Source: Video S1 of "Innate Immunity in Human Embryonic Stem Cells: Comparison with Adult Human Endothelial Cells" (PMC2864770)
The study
The authors compare human embryonic stem cells, before and after differentiation, with adult human aortic endothelial cells. They test how each responds to bacteria, bacterial molecules and cytokines, and measure expression of Toll-like receptors and their signalling genes.

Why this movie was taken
It is part of the basic description of the differentiated cultures used in the later tests. Cells of the H7 line were kept 4 days in suspension in medium with 20% fetal calf serum to form embryoid bodies, then plated on gelatin, where they kept differentiating as a mixed, adherent culture. This culture is 1 month after differentiation and corresponds to still images in Fig. 1C and D. No bacterial or drug treatment is mentioned. It is a single transmitted-light view with no fluorescent marker, so colours report no molecule. Frame interval, magnification and scale are not stated, there is no printed clock, and some frames are repeats.

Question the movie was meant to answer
What does the culture look like 1 month after differentiation, and does any part of it move, where and in what pattern?

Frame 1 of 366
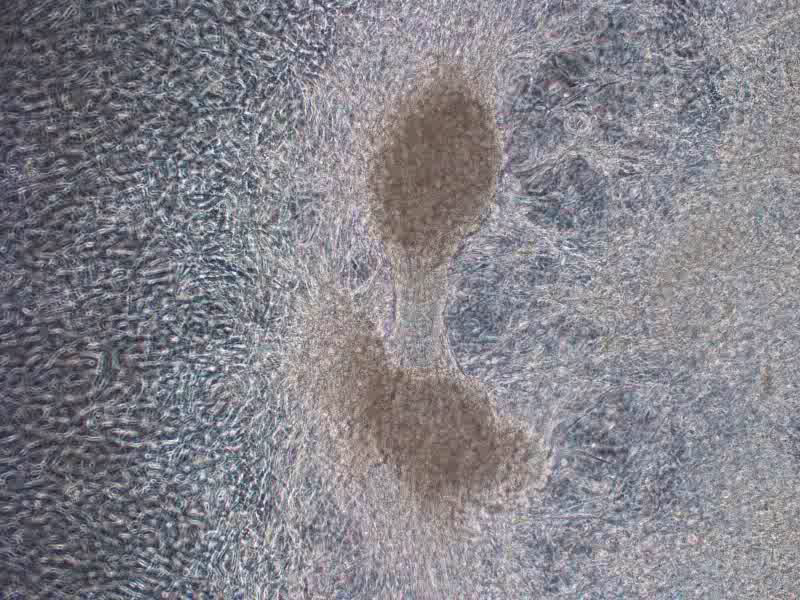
This culture is a mixed community of descendants of human embryonic stem cells, a month after embryoid bodies began differentiating. In suspension, such aggregates generally start forming derivatives of all three germ layers; once plated on gelatin, they attach and cells migrate out while the cores stay multilayered. Here two dense clusters, dark because many stacked cells block the light, are probably such cores or tissue that condensed later. A narrower, more translucent bridge of cells joins them, and its smooth, concave edges suggest tissue held under tension between two anchored masses.

Around the clusters, the outgrowth has spread into a continuous sheet. On one side, elongated, fibroblast- or mesenchyme-like cells lie in locally aligned streams; on the other, the layer is more uneven, with fibrous strands and thicker patches. This variety fits a mixed differentiated population, but shape alone cannot identify lineages.

The movie asks whether any of this tissue moves. In other embryoid body cultures, cardiomyocytes beat spontaneously: membrane pacemaking triggers calcium release, calcium drives actomyosin shortening, and gap junctions spread excitation between cells. Rhythmic shortening of a cluster or the bridge, with neighbouring tissue pulled along, would suggest that activity. This single frame gives architecture only: it cannot show whether anything contracts, or whether the tissue is at rest or shortened now.

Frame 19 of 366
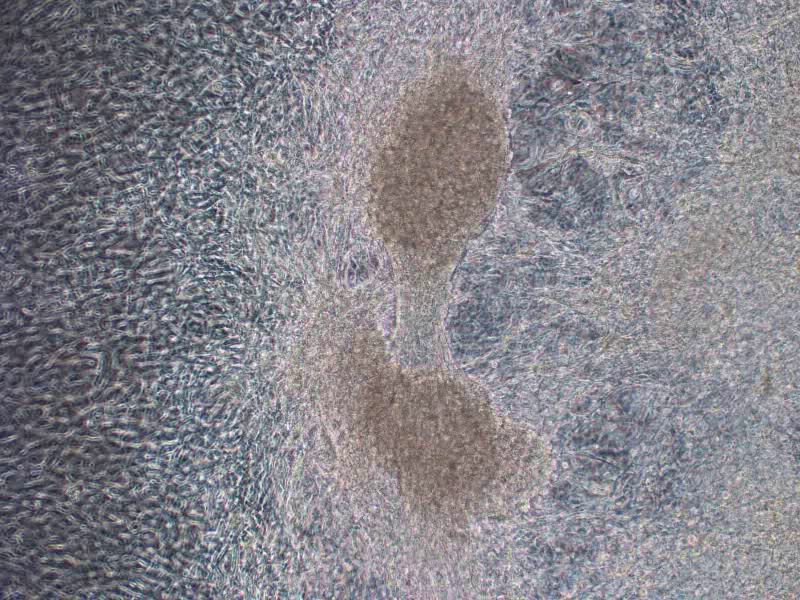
The tissue is moving: both clusters are probably relaxing from a contraction that was already under way when the movie opened. They broaden and let more light through, as expected if a shortened, thickened mass spreads and thins. The upper cluster's free flank bulges outward, the lower cluster's edges spread, and the small gap beside the bridge opens. Most of the change comes early and then slows. In the first part, the surrounding cells blur into streaks radiating from the clusters, consistent with motion along those lines, while cells farther out stay in place, which argues against stage drift.

The opening frame therefore probably caught the tissue in a contracted state. Both masses move together, so they may be electrically coupled, but one could also be tugging the other through the bridge. If these are cardiomyocytes, calcium is being pumped back into stores and cross-bridges are releasing. One relaxation does not establish a rhythm.

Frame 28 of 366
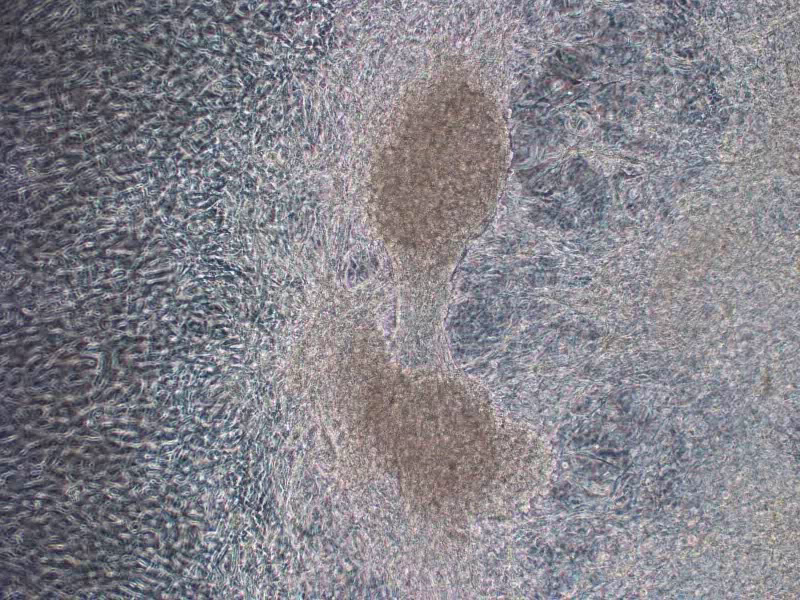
The tissue is now in a near-still pause: both clusters hold the broadened shape they had reached, with at most a trace of further outward settling along the free flank of the upper cluster. The bridge, the small gap beside it and the surrounding sheet keep their places. The earlier movement has therefore levelled off at a plateau, as expected when contractile cells finish relaxing and elastic tissue returns to its rest length. This relaxed form is a better candidate for the resting architecture than the opening frame.

The bridge keeps its concave outline even now, though its free edge is slightly uneven, so its overall shape does not depend on the contraction; adhesion, matrix and steady resting tension probably maintain it. If these are cardiomyocytes, this is the diastole-like interval, when calcium is low and pacemaker cells drift slowly toward threshold, which transmitted light cannot show. A rhythm still needs a second shortening.

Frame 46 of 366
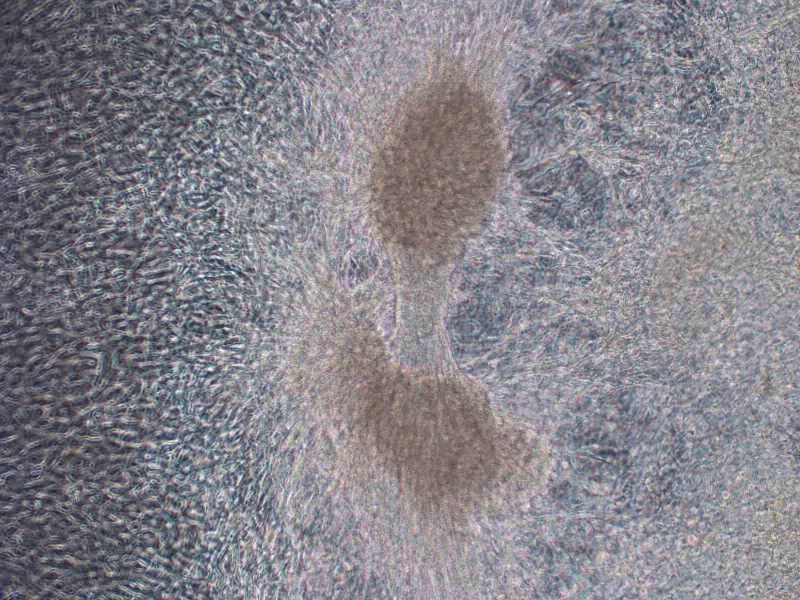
Both clusters have contracted a second time and are already well into release, so the earlier relaxation was part of repeated activity, and spontaneous beating is now the best reading. After the pause, the tissue begins to shift near frame 34, then quickly becomes smaller and darker as its cells crowd together. It stays near full shortening only briefly, for about five frames around frame 41. By the end more than half of the shortening has been undone: both masses have lightened, and the upper cluster's free flank has moved most of the way back outward.

The small gap beside the bridge narrows during shortening and nearby outgrowth is drawn into lines radiating from the clusters, while distant sheet cells stay put. These lines are clear while the clusters are shortened and nearly still, so they probably show, at least in part, cells stretched toward the clusters. The clusters are therefore probably the motors, with attached neighbours stretched passively.

No delay between the masses is resolved, which favours shared excitation, perhaps through gap junctions, though mechanical tugging remains possible. In cardiomyocytes, a calcium rise would drive this shortening; neither calcium nor cell identity is shown. Two contractions show recurrence, not yet a regular rhythm.

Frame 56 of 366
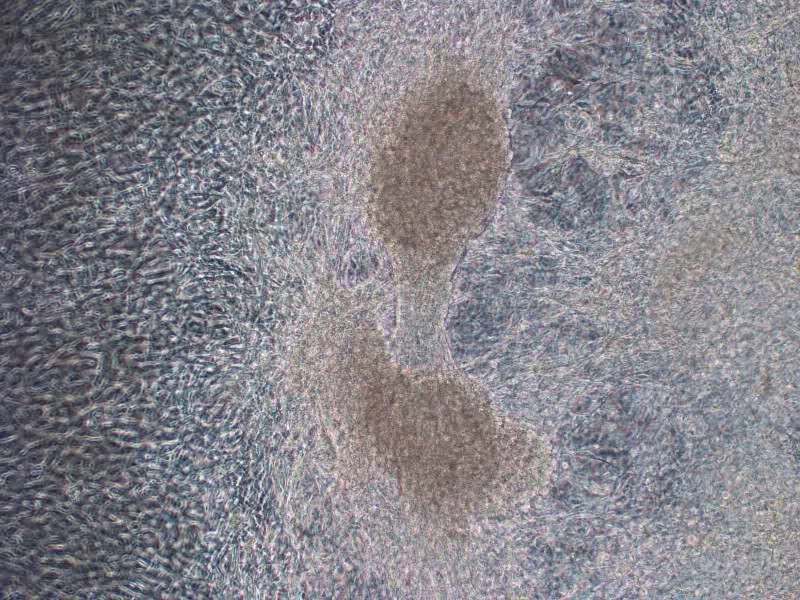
Both clusters complete the release of the second contraction, lengthening back toward the broad, more translucent form they held during the earlier pause. Most of the remaining recoil comes early, as the upper cluster's free flank moves outward and the small gap beside the bridge reopens. The tissue then slows almost to a standstill, with cell outlines along that flank sharp again. This repeats the fast-then-slow course of the first relaxation, and the return to nearly the same shape points to reversible beating rather than migration or lasting retraction.

If these are cardiomyocytes, SERCA pumps and sodium-calcium exchange would be lowering calcium so that cross-bridges detach, while titin, matrix and stretched neighbours pull the tissue back. The bridge keeps its length, so it shows no clear shortening of its own.

The radiating streaks around the clusters fade as the tissue lengthens, as expected if outgrowth cells pulled toward the clusters are being let go, although blur from the movement itself probably adds to them.

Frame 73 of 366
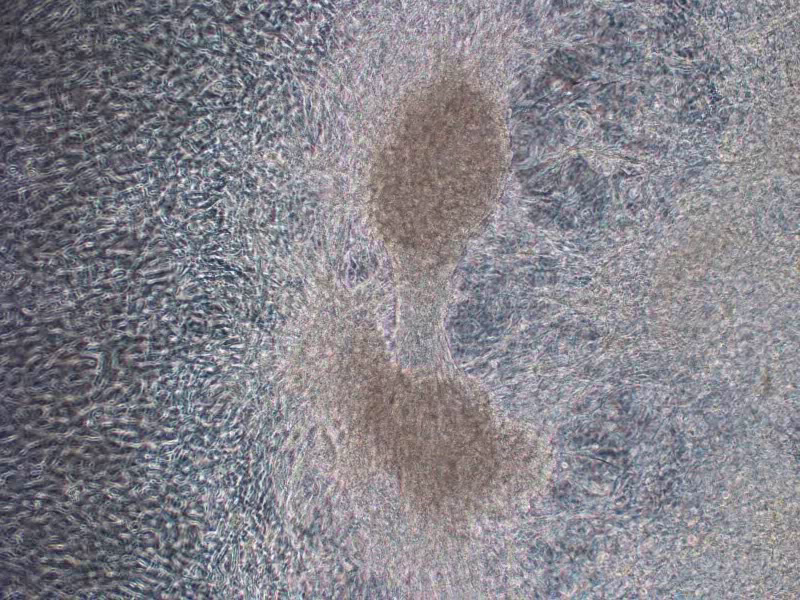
Both clusters are probably starting a third contraction after another long pause. For most of this interval they kept their broad, relaxed form, with cell outlines crisp along the upper cluster's free flank. Only at the end does that flank shift slightly inward, its outlines smear, and the tissue around both clusters blur, while distant sheet cells stay sharp. The motion therefore belongs to the clusters and their attached margins, not to the stage or focus. Shortening is only beginning, so its full extent is still to be seen.

A long rest broken by abrupt onset fits excitable tissue better than slow, tonic contraction. If these are cardiomyocytes, pacemaker cells would have drifted to threshold during the pause, then fired; calcium entry and store release would now be engaging cross-bridges. Both masses start within the same short window, which supports shared excitation but cannot rule out one pulling the other. The shoulder where the bridge joins the upper cluster blurs too, probably carried along by it. A third onset strengthens the case for rhythmic beating, though its regularity remains unmeasured.

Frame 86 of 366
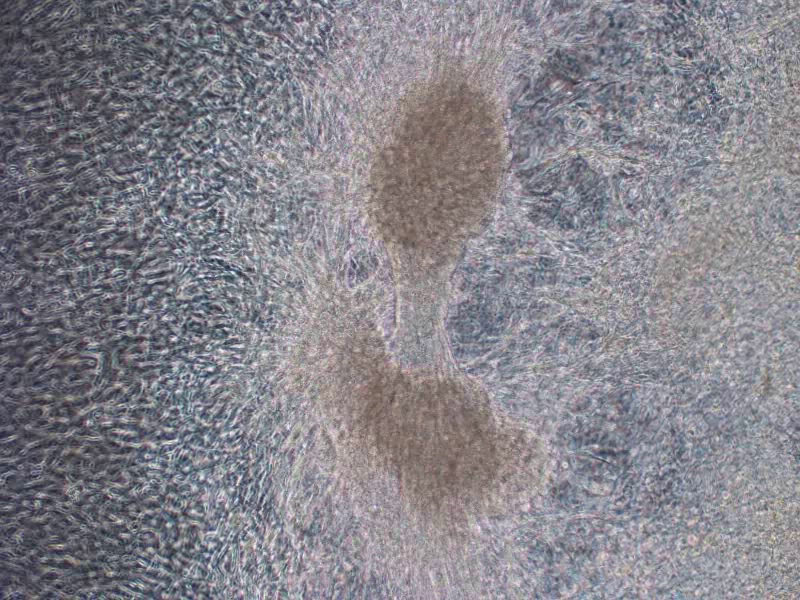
Both clusters have completed a third contraction and are already well into its release. Shortening came quickly after the onset I described: the tissue grew darker and more compact, and the upper cluster's flank drew inward. The cells held this crowded state only for about five frames, near frame 80. Now the upper cluster has lightened and recovered roughly two-thirds or more of its shortening, its grain smearing as it moves, while radial streaks in the outgrowth around both masses persist.

The two latest releases came roughly 40 frames apart, and all the cycles share a quick shortening, a short hold and a long rest, so pacemaker-driven beating is more likely than irregular twitching. A rate cannot be given without the frame interval, and repeated frames blur the spacing by two or three frames. If these are cardiomyocytes, the hold would be calcium-activated cross-bridges sustaining force, and the release would follow calcium removal.

The bridge does not visibly shorten while the clusters do, so it probably transmits tension, and possibly excitation, more than it generates force.

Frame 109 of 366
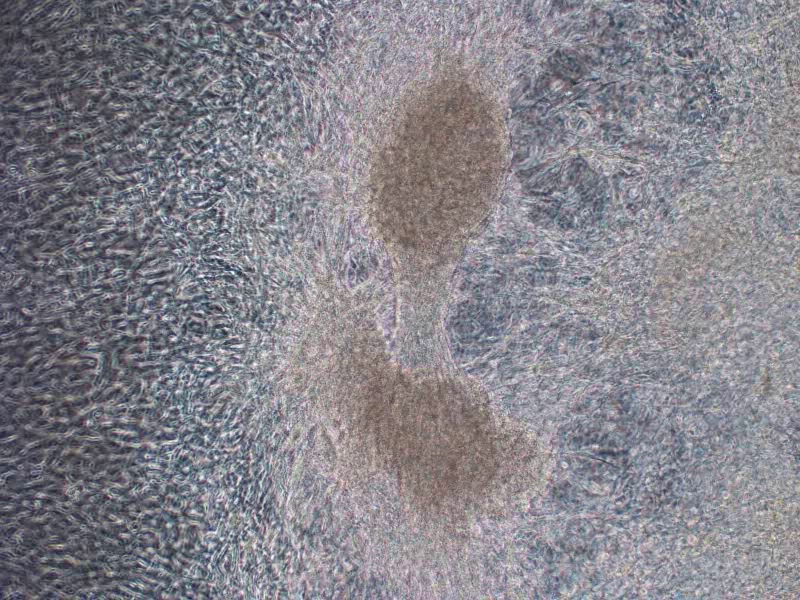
Both clusters finish their third relaxation, rest, and are now probably starting a fourth contraction. Most of the recoil comes early: the upper cluster's free flank moves outward, its tissue lightens, and the gap beside the bridge reopens. The cells then hold this broad form almost unchanged, with crisp outlines along the flank, so the tissue has again returned to its resting shape without obvious lasting retraction.

At the end, the clusters' grain and the outgrowth touching them soften together while distant sheet cells stay clear. The flank has barely moved, so the shortening itself is not yet shown, but the previous contraction began the same way. This onset comes about 36 frames after that one, close to the roughly 40 frames between releases, which strengthens the case for a steady pacemaker, within the limits set by repeated frames. If these are cardiomyocytes, calcium was probably low through the rest and is now rising as a new action potential spreads. Both masses again start with no resolved delay.

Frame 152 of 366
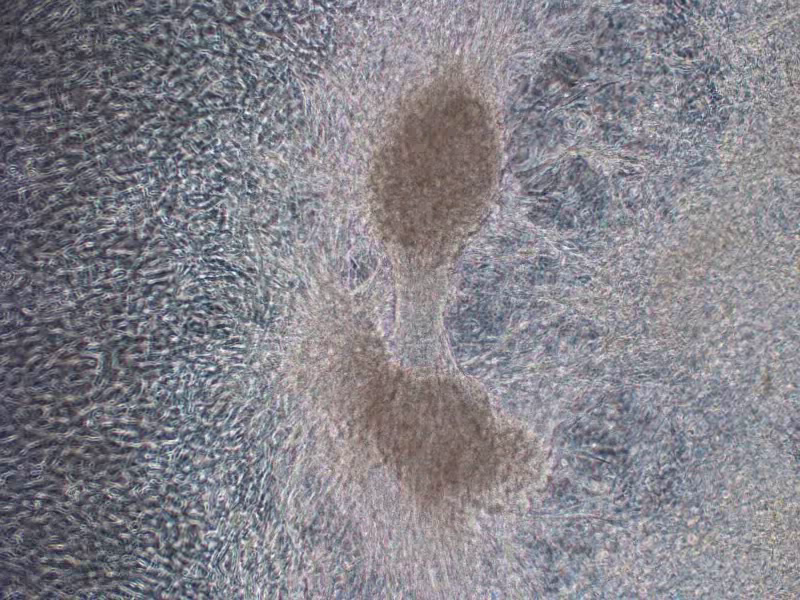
The clusters completed the contraction that was starting in the last note, relaxed, rested and have now contracted again, a fifth time counting the one under way when the movie opened. Each shortening makes the masses darker and more compact, and the upper cluster's free flank returns to nearly the same broad outline between beats. Resting form and apparent strength are therefore holding steady, with no visible fatigue, lasting retraction or remodelling.

The last three onsets are each about 36 frames apart, with no extra beat between them, which supports a stable pacemaker. If these are cardiomyocytes, such steadiness would need calcium stores to refill and ion channels to recover during each rest.

The beating territory has not grown: both masses shorten together, the bridge keeps its length although its upper end narrows slightly with the neighbouring cluster, and distant sheet cells stay still. Contractile cells are thus probably confined to the clusters, with the adjoining outgrowth pulled passively.

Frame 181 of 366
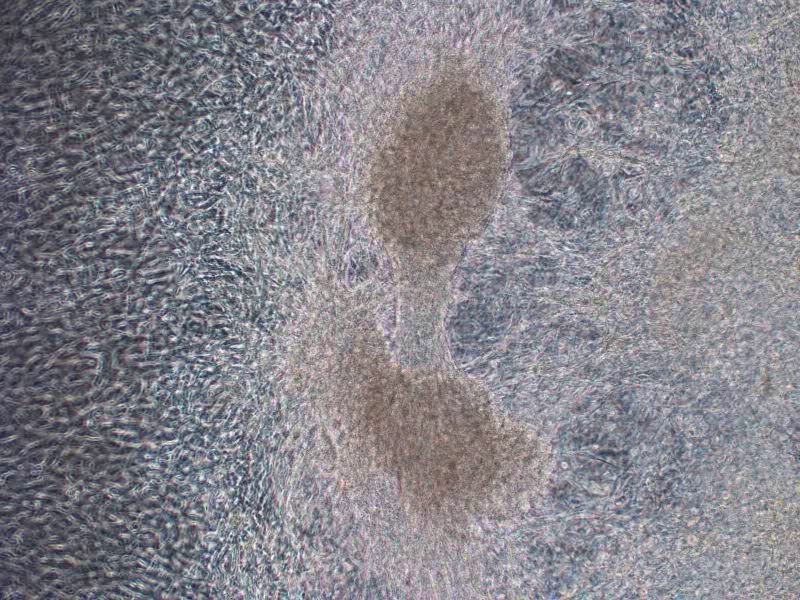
Both clusters relax from the fifth contraction, rest, and are now probably starting a sixth. Recoil is fastest at first: the upper cluster lightens and its free flank moves outward while the touching outgrowth smears. It then slows until cell outlines along that flank are sharp again, and the tissue rests in its usual broad form. At the end the flank and the clusters' grain soften once more while distant sheet cells stay clear, though shortening has barely begun.

This onset falls where the earlier spacing of about 36 frames predicted, so the case for a stable pacemaker strengthens. If these are cardiomyocytes, relaxation ends well before the next excitation, leaving a long diastole-like interval for calcium stores to refill.

The bridge's upper end widens slightly as the neighbouring cluster relaxes. It is probably passive tissue drawn in and let go by that cluster at each beat, although weak activity of its own cannot be excluded.

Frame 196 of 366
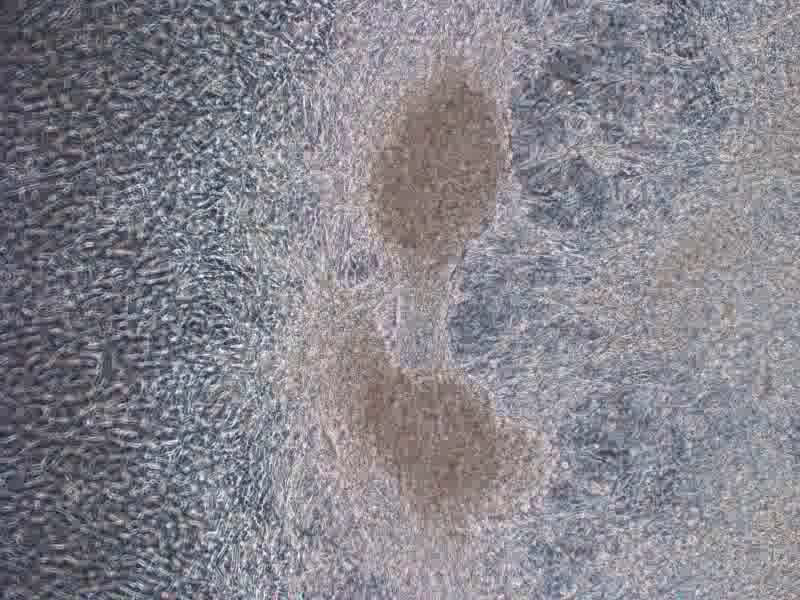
Both clusters complete the sixth contraction that was just starting, and by the end have released most of it. The tissue quickly darkens, the upper cluster's free flank draws inward and the gap beside the bridge narrows. The cells hold near full shortening for about five frames, roughly frames 186 to 190. They then lighten and move outward, so that only about a tenth to a seventh of the shortening remains; coarse compression in the last frame makes that fraction approximate.

The contraction takes about as many frames from onset to release as the third did, so the beat's shape is being preserved as well as its spacing. If these are cardiomyocytes, such repeatability would fit similar calcium transients and cross-bridge engagement from beat to beat.

Radial streaks in the adjoining outgrowth are strong during the hold, when the tissue hardly moves, which fits cells or fibres stretched toward the clusters better than motion blur alone. Video smoothing could preserve some of them into the release. Distant sheet cells keep their places.

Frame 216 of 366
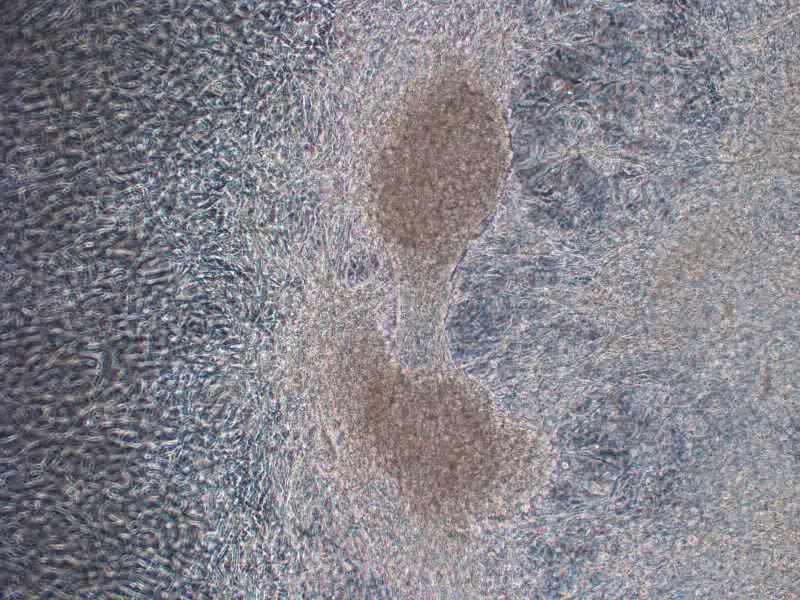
The tissue is resting between beats, after the last of its recoil from the sixth contraction. Both clusters keep nearly the same broad outline throughout, with at most a trace of early settling along the upper cluster's free flank; the small gap and bridge keep their places. The small remaining shortening fades to almost nothing, as expected when active force has gone and elastic tissue is easing back to its rest length.

The adjoining outgrowth has already lost most of its radial streaking and now regains crisp, granular cell texture. Its return to this unaligned look while the clusters lie at full length fits neighbours that are no longer being pulled, although the sharpening itself is partly the video recovering detail.

No seventh onset is visible yet, which agrees with the spacing of about 36 frames, since the next is due only now. If these are cardiomyocytes, calcium should be low, with pacemaker cells depolarizing toward threshold.

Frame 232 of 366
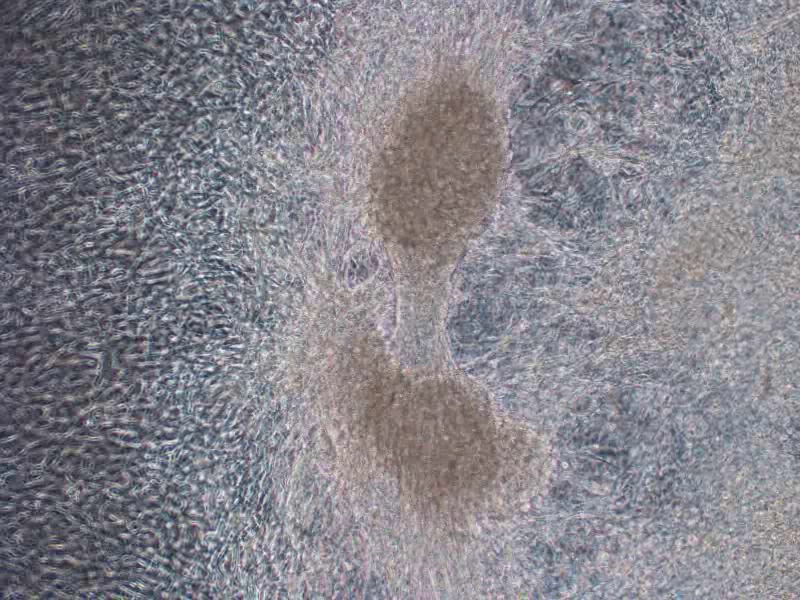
Both clusters have fired the seventh contraction, close to when the spacing of about 36 frames predicted, and are now well into release. Their grain softens first. Both masses then quickly become darker and more compact, the upper cluster's free flank draws inward, and change slows to a near hold around frames 223 to 226. By the end roughly three-quarters of the shortening has been undone, but that flank still lies inside its resting line, so recovery is incomplete. Fast shortening with slower recovery fits cardiomyocytes, in which calcium release is abrupt and its removal slower, although neither calcium nor cell identity is shown.

The bridge's upper end narrows as the neighbouring cluster shortens, while its midline keeps its length, so it is probably reshaped passively. Distant sheet cells stay put, so the beating territory is unchanged.

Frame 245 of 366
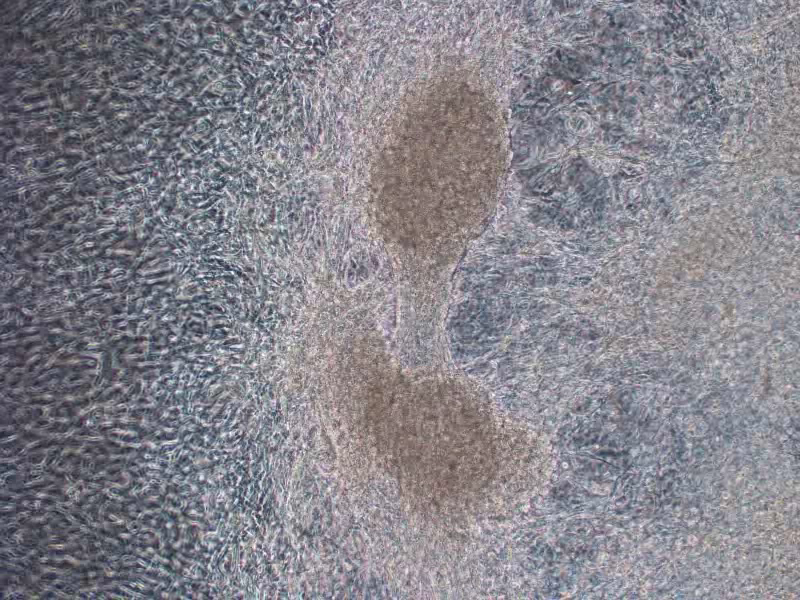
Both clusters finish relaxing from the seventh contraction and settle into another rest. The remaining recoil is modest and comes mostly in the first half of the interval. The upper cluster's free flank edges outward, its shoulder on the bridge broadens, and the bridge's upper end widens with it. After that the outlines barely move, while the clusters and adjoining outgrowth regain crisp cell texture.

This slow tail fits a tissue whose active force is fading while stretched matrix and neighbours draw it back to length. If these are cardiomyocytes, SERCA and sodium-calcium exchange would be clearing the last calcium from the filaments, leaving the cells excitable again. The return to the usual broad form after seven contractions shows no visible build-up of residual shortening. No eighth onset appears yet, in keeping with the roughly 36-frame spacing, which puts it several frames ahead.

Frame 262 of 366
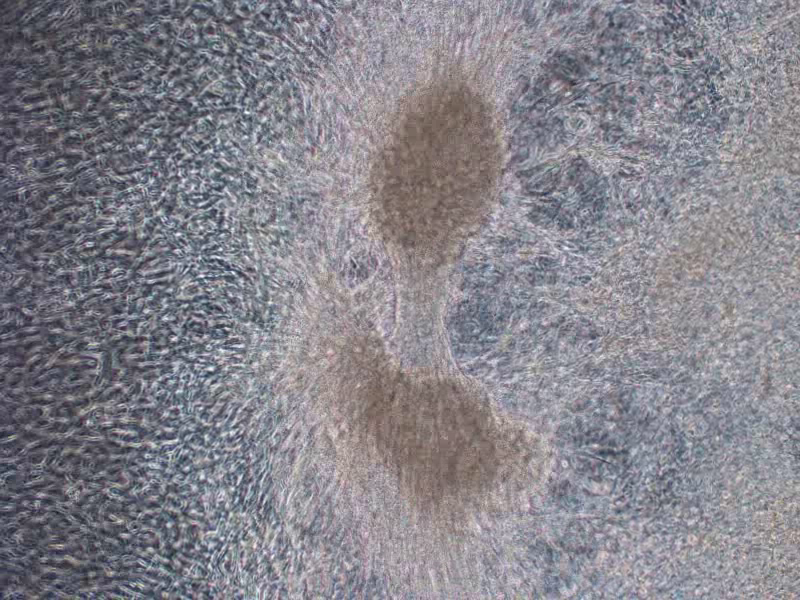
Both clusters rest briefly, then fire an eighth contraction close to when the 36-frame spacing predicted. Through the first half of the interval, cell texture stays crisp and the outlines hold. The grain then softens, and within a few frames both masses become darker and more compact. After a hold of about five frames they start to release, and by the end roughly a third to two-fifths of the shortening has been undone.

The clusters' far ends, away from the bridge, draw noticeably inward, moving about three times as far as their bridge-side ends or more. Force is therefore shortening the masses from their outer ends, with the bridge region probably a firmer mechanical anchor. The bridge's upper end narrows without measurable lengthening along its midline, so its shoulder is probably drawn in by the neighbouring cluster.

If these are cardiomyocytes, shared excitation would explain the joint onset, with fast calcium release driving the abrupt shortening. The regular timing still supports a stable pacemaker.

